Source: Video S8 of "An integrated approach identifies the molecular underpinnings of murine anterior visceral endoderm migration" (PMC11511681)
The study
The authors combine single-cell RNA sequencing, phosphoproteomics and live imaging of early mouse embryos to study the anterior visceral endoderm (AVE), a group of cells in the epithelium covering the embryo. They also test the role of the signalling protein SEMA6D using knockout embryos.

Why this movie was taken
It views AVE cells at higher resolution than the confocal movies, so that the shape of individual cells and their edges can be followed. This is a wild-type embryo, isolated at 5.5 days post coitum and cultured. Green is the Hhex-GFP reporter, which labels AVE cells; GFP can persist after the gene is switched off. Other tissues have no separate marker. Single panel: each frame is a lattice light-sheet maximum intensity projection of 643 optical sections, 5 min apart, with a printed clock from 0 to 420 min. Anterior is left and the distal tip of the embryo is at the bottom. A scale bar is drawn but its length is not stated for this movie.

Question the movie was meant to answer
How do the position, shape and edges of the GFP-labelled cells change, if at all, over 7 h?

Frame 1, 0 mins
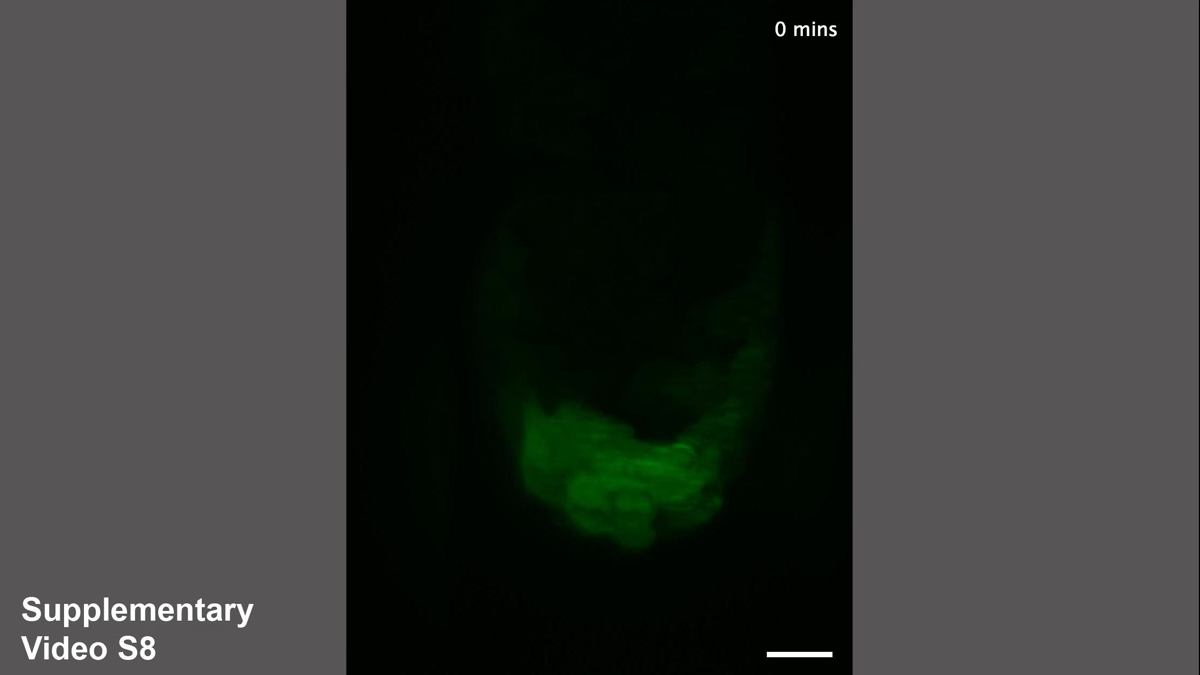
The mouse egg cylinder is a cup of pluripotent epiblast beneath the extraembryonic ectoderm, all wrapped in a single-layered epithelium, the visceral endoderm. From other work, Nodal signalling induces AVE cells at the distal tip, where they are farthest from inhibitory signals of the extraembryonic ectoderm. They then migrate proximally up one side, extending protrusions and exchanging neighbours within an intact epithelium (PMC2914637), and stop near the epiblast–extraembryonic boundary (PMC3042994). Their secreted Nodal and Wnt antagonists, such as CER1, LEFTY1 and DKK1, confine primitive streak formation to the opposite side, so this movement sets the head–tail axis. The movie asks how individual cells change position, shape and edges along the way.

At 0 min the AVE is still largely distal: strongly Hhex-GFP-positive cells form a contiguous cap over the tip. The cap is already lopsided, with bright cells reaching higher on the anterior flank and ending in an uneven, peaked margin, so migration may just be starting, though one frame cannot show movement. Weaker signal runs up both flanks, as a thin anterior wall and a broader posterior band, and ends at a similar level on each side. It probably comes from visceral endoderm cells with low or residual reporter, although background fluorescence could contribute. Some distal cells are individually outlined, but the projection overlays near and far surfaces, so elsewhere apparent edges may be overlapping cells.

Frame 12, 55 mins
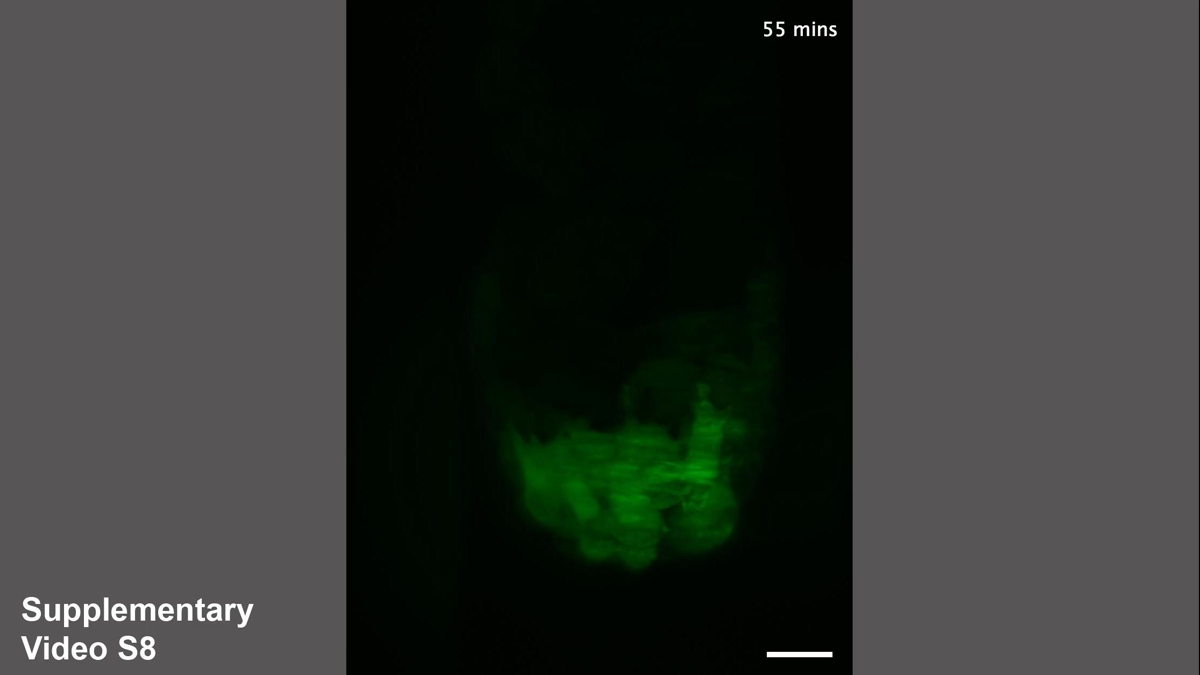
The AVE cells are reshaping individually rather than advancing as one even front. The clearest change is on the posterior-facing side of the cap, where a strongly Hhex-GFP-positive cell, or a few overlapping ones, rises from about 20 min and by 55 min forms a narrow column with a thin proximal tip. The neighbouring margin also rises relative to the distal tip and becomes notched, while fine points persist on the anterior flank, where the margin makes little net gain. These extensions are probably actin-driven protrusions reaching between or beneath neighbours, though GFP does not report actin and the fine horizontal streaks should not be read as filaments.

A darker cleft opens between bright distal cells; it may hold a GFP-low cell, since the epithelium is not outlined.

The early anterior lopsidedness has lessened, so it is weaker evidence of migration than I suggested. Because the tallest column lies away from the anterior flank, embryo rotation or near–far overlap may contribute, and directed anterior migration is not yet shown.

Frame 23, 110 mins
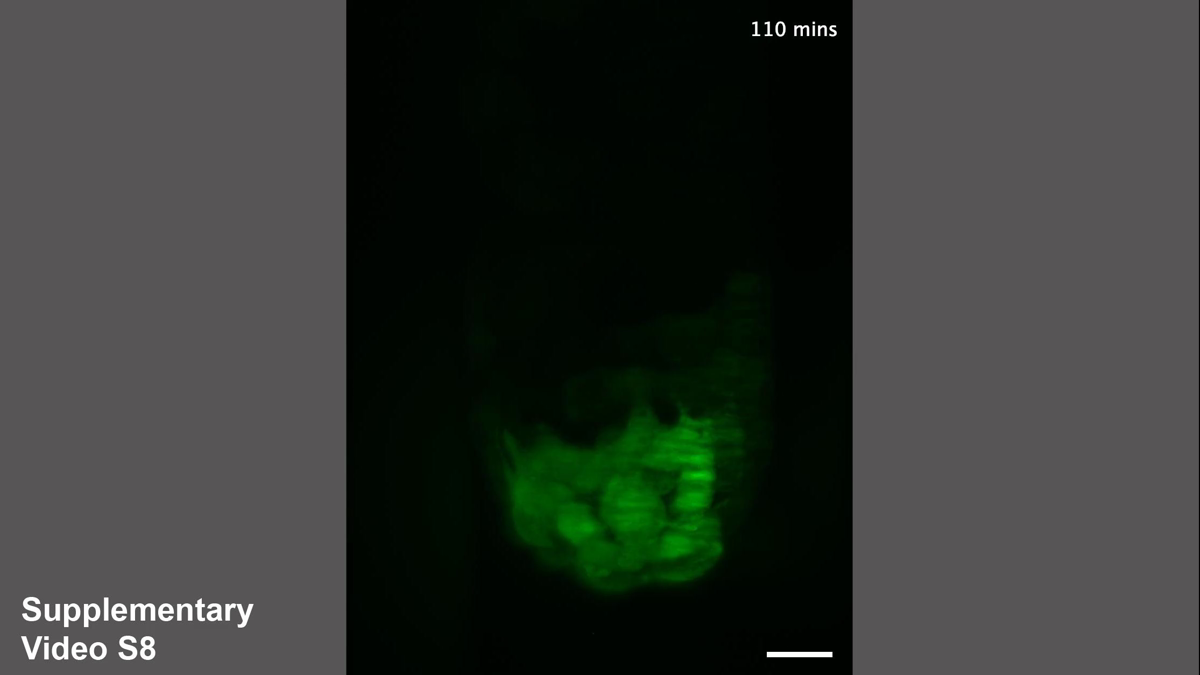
AVE cells are throwing out short-lived protrusions without yet relocating as a group. The strongly Hhex-GFP-positive posterior-side column sprouts a ragged, forked extension by 75 min. By 80–90 min it narrows to a thin strand beside a rising neighbour, and at 100 min its fine tip bends anteriorly. By 110 min most of that reach is gone, leaving short spikes around a dark notch. In other Hex-GFP embryos, early AVE cells likewise send transient protrusions toward the proximal side (PMC2914637). Slow extension followed by loss within about 10 min suggests exploratory actin-driven probing, then contractile retraction, though neither actin nor myosin is labelled. Such a local cycle makes whole-embryo rotation an unlikely sole explanation for the earlier column.

The anterior cells probe too: from about 90 min two fine, parallel processes lengthen along the anterior flank, and they are still present at 110 min. The cell margin behind them gains little ground, so directed migration remains unproven.

Below the column, an elongated central cell becomes rounded by 95–100 min, with darker borders separating it from its neighbours. Mitotic rounding is possible, but no division is visible, and overlap could contribute.

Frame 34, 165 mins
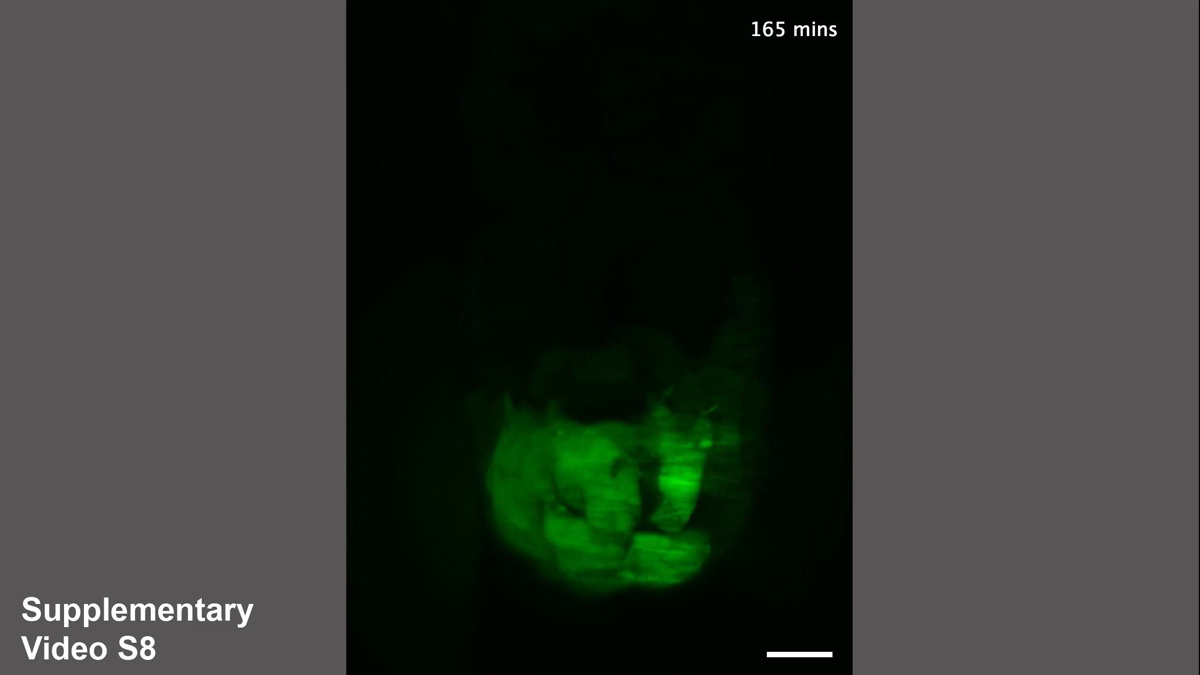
The AVE cap is loosening into separate cells and clusters while its anterior part spreads. Between 130 and 140 min the strongly Hhex-GFP-positive posterior-side column loses its bright connection to the distal cell below. By 155 min a dark cleft also divides it from the central cells. It is now an elongated cell, or a few overlapping ones, with a tapered distal end and fine proximal spikes reaching both ways. That polarity suggests protrusion in front and tail withdrawal behind. The clefts are probably occupied by GFP-low cells, allowing neighbour exchange without tearing the epithelium, but those cells are unlabelled.

The rounded central cell loses its roundness at 115–120 min and is replaced by two lobes, separate by about 130 min; the lower one is distinctly rounded at 145 min. Rounding followed within 20–30 min by two bodies makes division plausible, and other work links visceral endoderm divisions to faster AVE migration (PMC6553843), though overlapping cells could look the same without a nuclear marker.

The anterior group bulges outward and its margin stands about a sixth higher above the distal tip than at 110 min, while the tip stays put. This is the first appreciable anterior gain, but slight rotation could contribute.

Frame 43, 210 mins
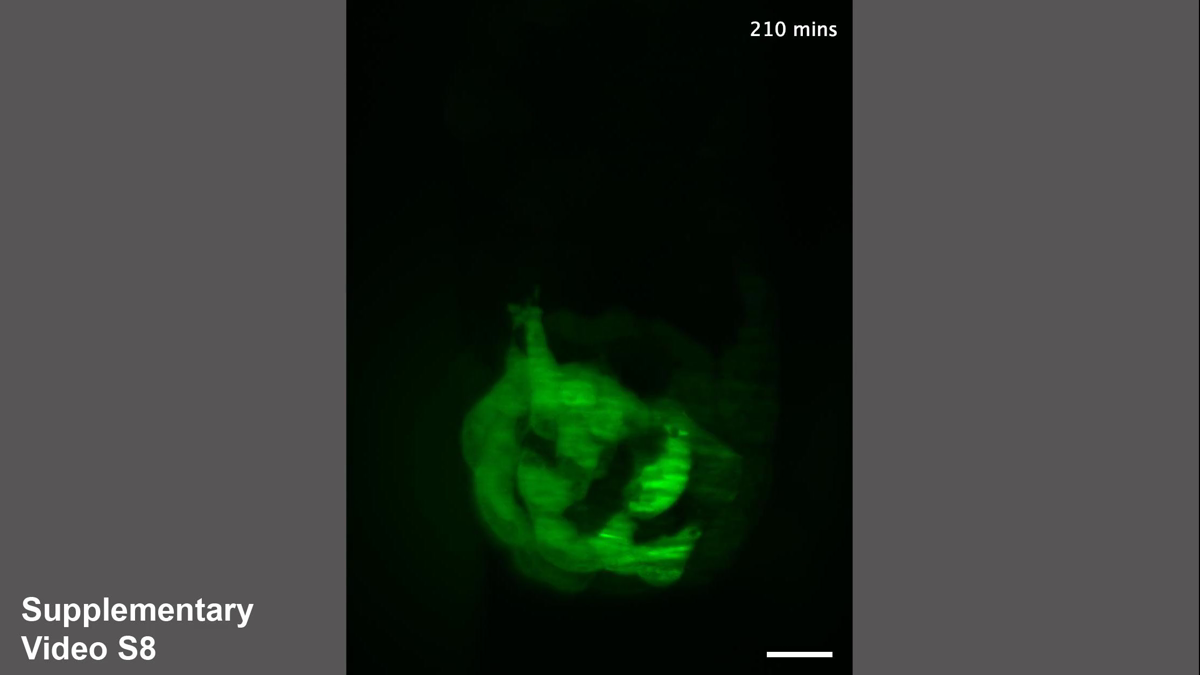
The anterior AVE cells now take the lead, extending a protrusion that is followed by cell bodies. Short forked spikes on the anterior margin at 180 min become one long finger by 190 min. Its tip frays and is still reaching proximally at 210 min, with a shorter process beside it. In other embryos leading AVE cells carry long lamellar protrusions tipped by two filopodia-like horns (PMC2914637), which this fits. Probably, branched actin drives the tip while adhesion stabilises it, though neither is labelled.

Behind it, the central Hhex-GFP-positive cells shift proximally. Their tapered distal end, still trailing at 195 min, is largely withdrawn by 210 min, and dark gaps widen below, presumably occupied by GFP-low cells. Over these 45 min the anterior and central margin climbs by about a fifth to a third of its height above the distal tip, while the tip barely moves and the posterior-side margin gains little. This uneven rise makes rotation alone unlikely and is the best evidence yet for anterior-proximal migration. A band of weakly positive cells just ahead of the front rises with it, so neighbouring visceral endoderm is probably displaced too.

The posterior-side column instead loses its spikes, shortens and bends, so its earlier front–rear polarity did not lead to sustained advance. The distal cell below sends a short peak toward it from about 195 min, perhaps re-establishing contact.

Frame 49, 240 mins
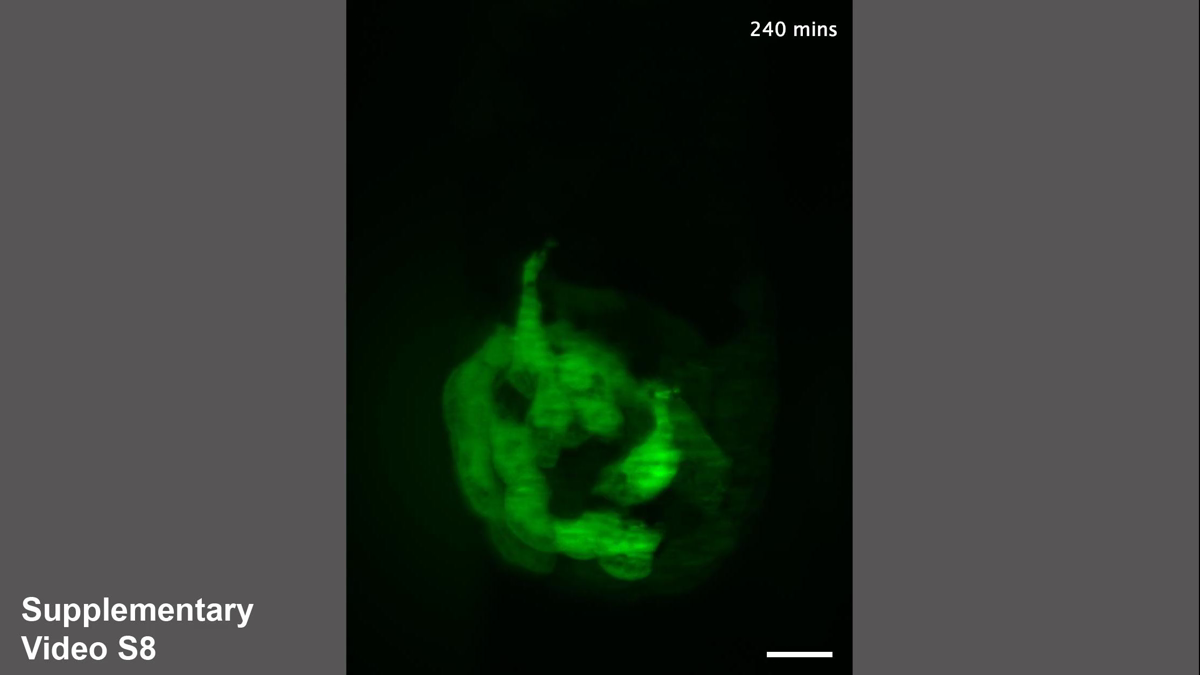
The AVE's anterior-proximal advance continues: the leading finger keeps lengthening and cell bodies follow. Its frayed tip climbs well beyond its 210 min position, becoming a slender process with a bent end, while the central Hhex-GFP-positive cells behind it also move proximally, gaining in 30 min most of the distance they had covered in the preceding 45. The distal tip shifts only slightly, so drift cannot explain this gain. The shorter process beside the finger, already present at 210 min, thins to a spike around 225 min and is only a stub by 230 min, suggesting that only some protrusions become stabilised, probably through adhesion. The weakly positive cells ahead keep rising with the front.

The distal Hhex-GFP-positive cells also move: their trailing posterior-facing edge slides anteriorly around the distal outline, and weakly positive cells occupy the ground behind. The AVE is therefore leaving the posterior side of the tip as its front climbs, which a simple lengthening of anterior protrusions would not produce.

The posterior-side cell repolarises. From about 225 min it narrows proximally into a spiked neck, and by 240 min its body has moved up too, so its earlier loss of polarity was a pause. Its distal end tapers, perhaps as a trailing tail.

The distal cells' peak meanwhile withdraws into a compact, blunt edge without lasting contact.

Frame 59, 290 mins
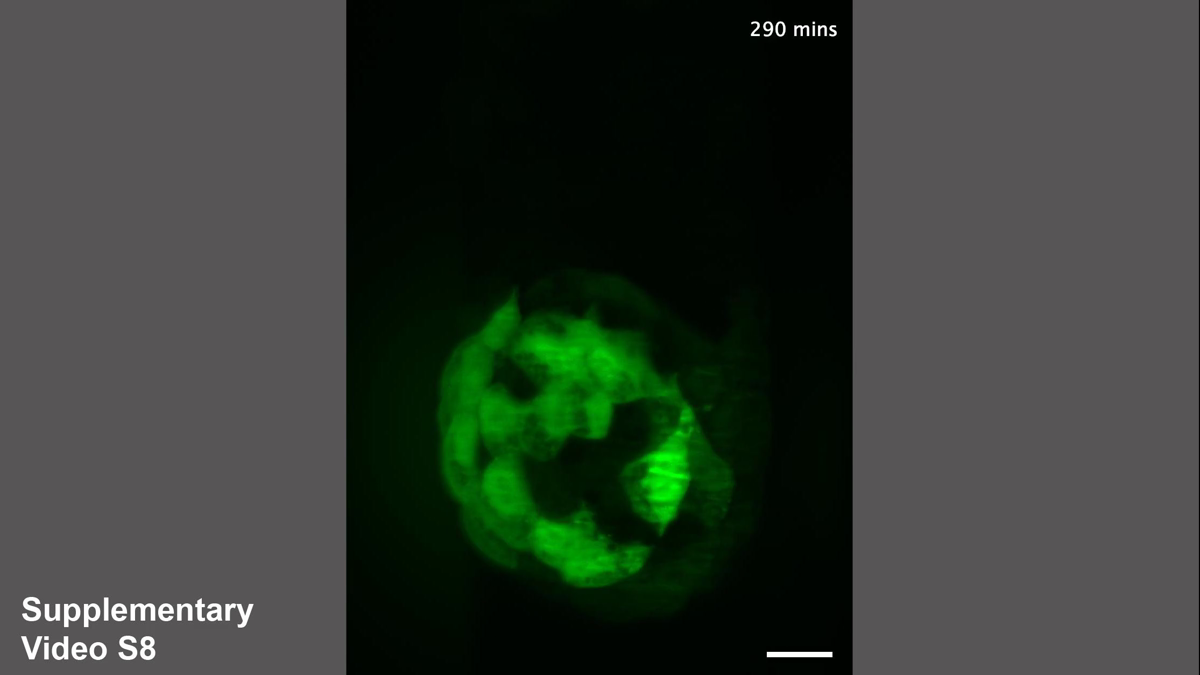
The AVE's lead cell gives up its long finger but keeps the ground its body has gained. The process thins to a thread by 250–255 min and is gone by 265 min, leaving a broad, blunt front that stands above the finger's 240 min base. Probably actomyosin contraction withdraws it as the body moves up, although neither is labelled. From about 255 min the margin also climbs much more slowly. The front now lies not far below the upper limit of the weakly positive visceral endoderm; if that limit is near the epiblast–extraembryonic boundary, where AVE cells are known to halt (PMC3042994), the cells may be nearing their stopping point, but the boundary is unmarked.

Probing continues. The neighbouring anterior-flank cell forms a pointed cone at 245–260 min, is blunt at 270–280 min and is sharply pointed again by 290 min, while the central front bears short spikes from 275 min.

The central Hhex-GFP-positive cells extend posteriorly and, from about 265 min, appear joined by a narrow bridge to the posterior-side cell's neck, though overlap could mimic contact. That cell becomes spindle-shaped without further proximal gain; its thin rear tip reaches the distal cells at 270–285 min and then separates. Distally, a spike probes the gap around 275–280 min and then shortens. Weakly positive cells now line the distal outline beneath the bright cells, so the AVE no longer forms the very tip.

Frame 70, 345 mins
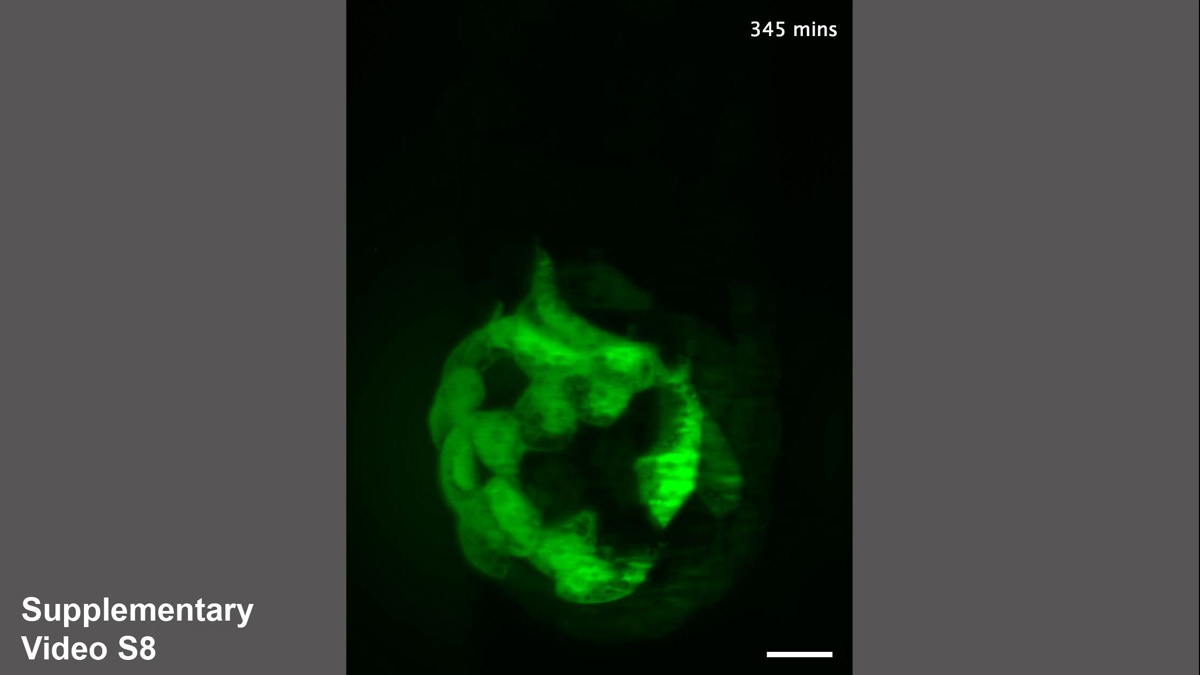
The AVE's front is building reach without moving its cell bodies much. The anterior-flank cell's point blunts by about 305 min, briefly regrows a thin spike at 320 min and then shortens again, so it is only a transient probe. By 335 min several ragged spikes emerge beside it from the central front, and by 345 min one tapered finger dominates, reaching well beyond the old margin. Its base runs into cells newly stretched along the front, while rounder Hhex-GFP-positive cells become distinct behind them. Probably one actin-driven protrusion has outlasted its neighbours, though the finger could still collapse.

The posterior-side cell lengthens its neck, yet its tapered rear stays nearly fixed, suggesting that distal adhesion holds it while the front pulls. Its bridge to the central cells thickens, though overlap remains possible.

The distal cells' peak changes shape repeatedly without crossing the gap, which presumably still contains GFP-low cells.

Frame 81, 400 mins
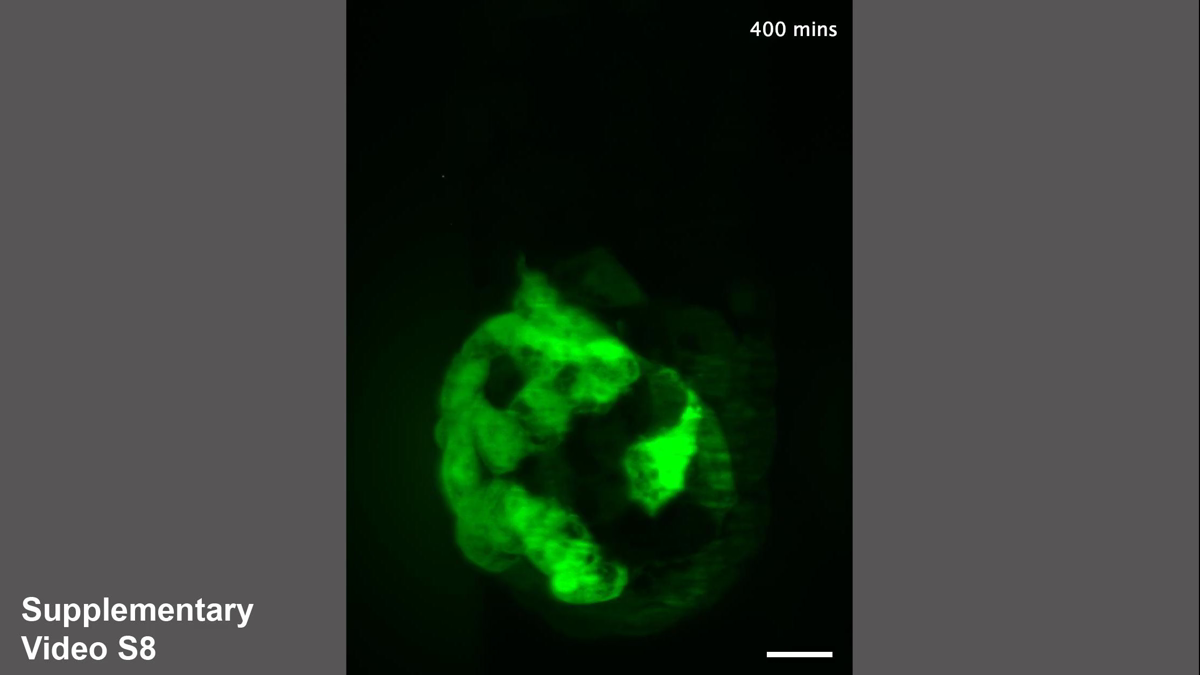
The AVE's front consolidates its last finger instead of extending it further. The tapered protrusion shortens from about 365 min while its base broadens, leaving a wedge topped by a thin spike at 400 min. Unlike the earlier fingers, it has not collapsed to the margin, so cytoplasm may be filling the protrusion as the cell body follows, although the other central cells gain little ground.

The posterior-side cell becomes compact. Its bright neck narrows and bends from 380 min, its body widens toward the central gap with ragged edges, and its rear rises slightly by 400 min, which fits release of distal adhesion. As the neck withdraws, a dim, outlined cell becomes clear in the concavity between it and the central group, with a faint edge spanning the former bridge by 395–400 min. The bridge may therefore have run along this GFP-low cell rather than joined two bright ones, and part of the cleft is occupied.

The distal cells' peak is replaced by a broad, thin-edged lobe around 380 min, and their posterior-facing edge withdraws. Dark round spaces within them are probably endocytic vesicles, which are abundant in visceral endoderm (PMC6629654). Between these distal cells and the posterior-side cell the gap persists.

